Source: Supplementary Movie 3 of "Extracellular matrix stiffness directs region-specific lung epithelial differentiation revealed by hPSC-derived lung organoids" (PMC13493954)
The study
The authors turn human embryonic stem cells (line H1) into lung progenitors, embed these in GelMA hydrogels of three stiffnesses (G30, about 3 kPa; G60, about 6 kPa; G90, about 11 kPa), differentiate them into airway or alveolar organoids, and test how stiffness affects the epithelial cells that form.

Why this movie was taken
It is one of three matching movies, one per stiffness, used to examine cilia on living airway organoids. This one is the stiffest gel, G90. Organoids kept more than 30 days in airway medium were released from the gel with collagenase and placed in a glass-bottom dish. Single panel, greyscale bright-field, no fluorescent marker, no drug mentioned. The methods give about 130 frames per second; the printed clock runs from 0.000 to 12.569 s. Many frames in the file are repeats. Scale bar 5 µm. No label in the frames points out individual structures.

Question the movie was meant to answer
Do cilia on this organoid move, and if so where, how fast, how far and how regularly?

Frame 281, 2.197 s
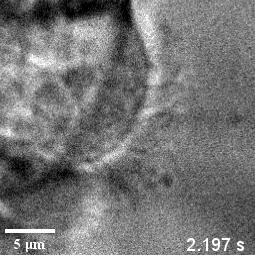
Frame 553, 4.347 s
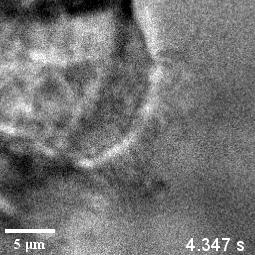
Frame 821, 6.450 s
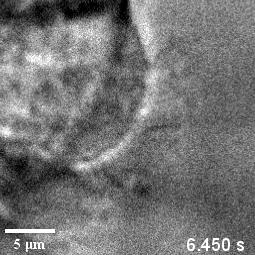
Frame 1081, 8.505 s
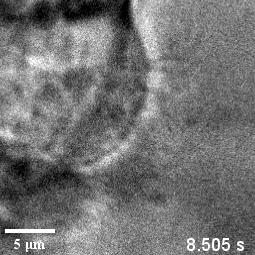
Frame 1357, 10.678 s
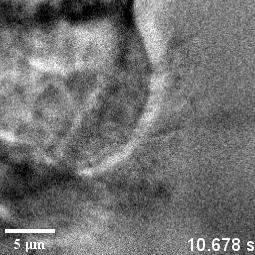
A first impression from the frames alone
The body's two rocking rates lie evenly either side of the flank/shoulder rate, as if two ciliary groups were being multiplied. The notes measure body rocking near 7.6 and 9.5 Hz with little at 8.6 Hz, while the tuft beats at 7.6 and the flank/shoulder cilia at 8.6. The body rates average about 8.55 Hz, close to the flank/shoulder rate, and 2 x 8.6 - 7.6 = 9.6, close to the unexplained 9.5. This is the spectrum of a rhythm near 8.6 Hz whose sign and amplitude are set by a slow cycle of about 1 Hz, the rate at which the two groups slip past each other. It would also give two swellings of rocking per slip cycle, matching the reported two per second. A hidden third ciliary group at 9.5 Hz is then not the only explanation. Nonlinear coupling between groups (inference) would be unusual at this scale. The equal spacing could still be coincidence.

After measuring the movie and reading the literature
Body rocking is not multiplied by visible cilia
In one lung organoid the two main sideways rocking rates look evenly spaced around one visible group of cilia, but their timing drifts away from that pattern, so the spacing is best treated as coincidence; what drives the rocking was not seen.

Not tested first: what drives the rocking. Unseen cilia were not imaged and the field holds no fixed object to rule out vibration. Everything below concerns one organoid in one movie.

Two ciliary groups are in view. A tuft beats at 7.60 Hz, flank and shoulder at 8.58 Hz. The body rocks sideways by about 0.2 µm at 7.55 and 9.56 Hz with little between. The first reader noticed that 2 x 8.58 - 7.60 is 9.56 Hz and proposed that the two rhythms are multiplied.

The arithmetic is right, but the pattern holds in 1 of 2 axes. Vertically the same body shows eight lines from 6.6 to 10.2 Hz, including 8.56 Hz as strong as 9.57 Hz.

The deciding test is phase. A 9.5 Hz rhythm made from the two groups should follow their phases. In x it fails for 6 of 6 choices of reference: locking is 0.54-0.70 and phase drifts by -0.03 to -0.04 Hz. Rhythms planted with true locking did better in every one of 300 trials per choice. A direct comparison also favours an independent rhythm recorded on the same slightly uneven clock. The lower rate fails to follow 3 of 3 tuft-rate signals. The two swellings per second are the difference between the two body rates, and rocking minima show at most a weak preference within the tuft-flank slip cycle.

Three results do not help this reading. In y the planted control itself fails, so y says nothing, and its model comparison leans slightly the other way. The x locking is a little lower than in planted independent rhythms, so a perfectly steady independent line is too simple. A lag that wanders cannot be excluded in 12 s.

The recording has a flaw: all 4 of 4 tracked regions jump together at 0.54 s by about 65 ms, and later share a slow time wander, which makes unrelated rhythms look partly locked. Removing it sharpens the 9.5 Hz line and moves it to 9.53 Hz.

No patch in view beats at 9.57 Hz, in a map that finds tuft and shoulder. Groups out of view, adding simply, are the likely cause (inference). Cilia moving free airway organoids, patches of differing rate and summed uncorrelated flagella are all known. In 0 of 2 other brightfield movies does the pattern repeat; the G60 check is weak. The paper plots only mean beat rates. Equal spacing is best treated as chance among many lines (5% for the pair under my post hoc line list).

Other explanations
1. Constant-phase multiplication of tuft and flank rhythms. For: peak frequencies agree within 0.01 Hz before clock correction. Against: phase tests above; sum of the two body phases does not follow twice the shoulder phase (locking 0.31, drift -0.10 Hz, a check, no planted control); 22 rocking minima have no preferred place once per tuft-flank slip (R = 0.07) and at most a weak one twice per slip (R = 0.33), with envelope locking 0.19 inside its shifted null (95th percentile 0.30). About 3%.
2. Multiplication with a wandering phase lag, or involving an unseen group. Not testable in 12 s; no bicoherence run. About 4%.
3. Sampling artefact. Even 42.3 frames/s excludes repeated-frame sidebands; the gap and wander affect cilia and body alike. Folding of a true 32.8 Hz motion is possible but unlikely (inference). About 3%.
4. Stage or dish vibration driving the body lines (compatible with the coincidence reading). Motion is nearly uniform across the body, which fits rigid rocking and vibration alike. G30 and G60 lack the 7.55/9.56 pair at this size, but vibration can change between sessions. About 15% as the source.
5. A 9.57 Hz ciliary patch in view. After regressing out body motion the maximum is 2.9-3.3 grey levels, against 2.9 at an empty 9.1 Hz; the same map finds tuft (18.5) and shoulder (15-19). A weak or out-of-focus patch could be missed. About 5%.

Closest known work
Nearest: PMC9089294 (opened, passages): beating cilia propel free apical-out airway organoids. Same: the body is moved by its cilia. Differs: no rocking spectrum in the passages read.
PMC7616083 (opened, passages): in choanoflagellate colonies flagella beat uncorrelated and colony velocity is roughly the linear sum. Same principle as the inferred explanation; other organism, slower motion.
PMC9940908 (opened, passages): zebrafish nose cilia form stable patches of different beat frequency; organ not free to rock.
PMC3973360 (opened, passages): Chlamydomonas flagellar slips with slight cell-body rocking.
PMC4113993 (opened, passages): widely spaced Volvox flagella drift apart, coupling negligible; analogy only.
Left as new: nothing established. A multi-line rocking spectrum of one airway organoid was not found in these searches, but its cause is untested.

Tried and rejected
Phase test in y: planted control fails, so no conclusion. My earlier statement that y agrees at 0.5 s smoothing is not used as support.
G60 phase test: negative but weak.
Static regression on the combination: its null moves off the lines, so it does not test locking.
Upper-body registration failed on a few frames, not used.
Aliasing from an uneven frame pattern was my first suspicion; the even clock rejected it.
Bicoherence not run: too few independent segments in 12 s.
Chance estimate (18% for one line, 5% for the pair) depends on my post hoc list of 11 lines.

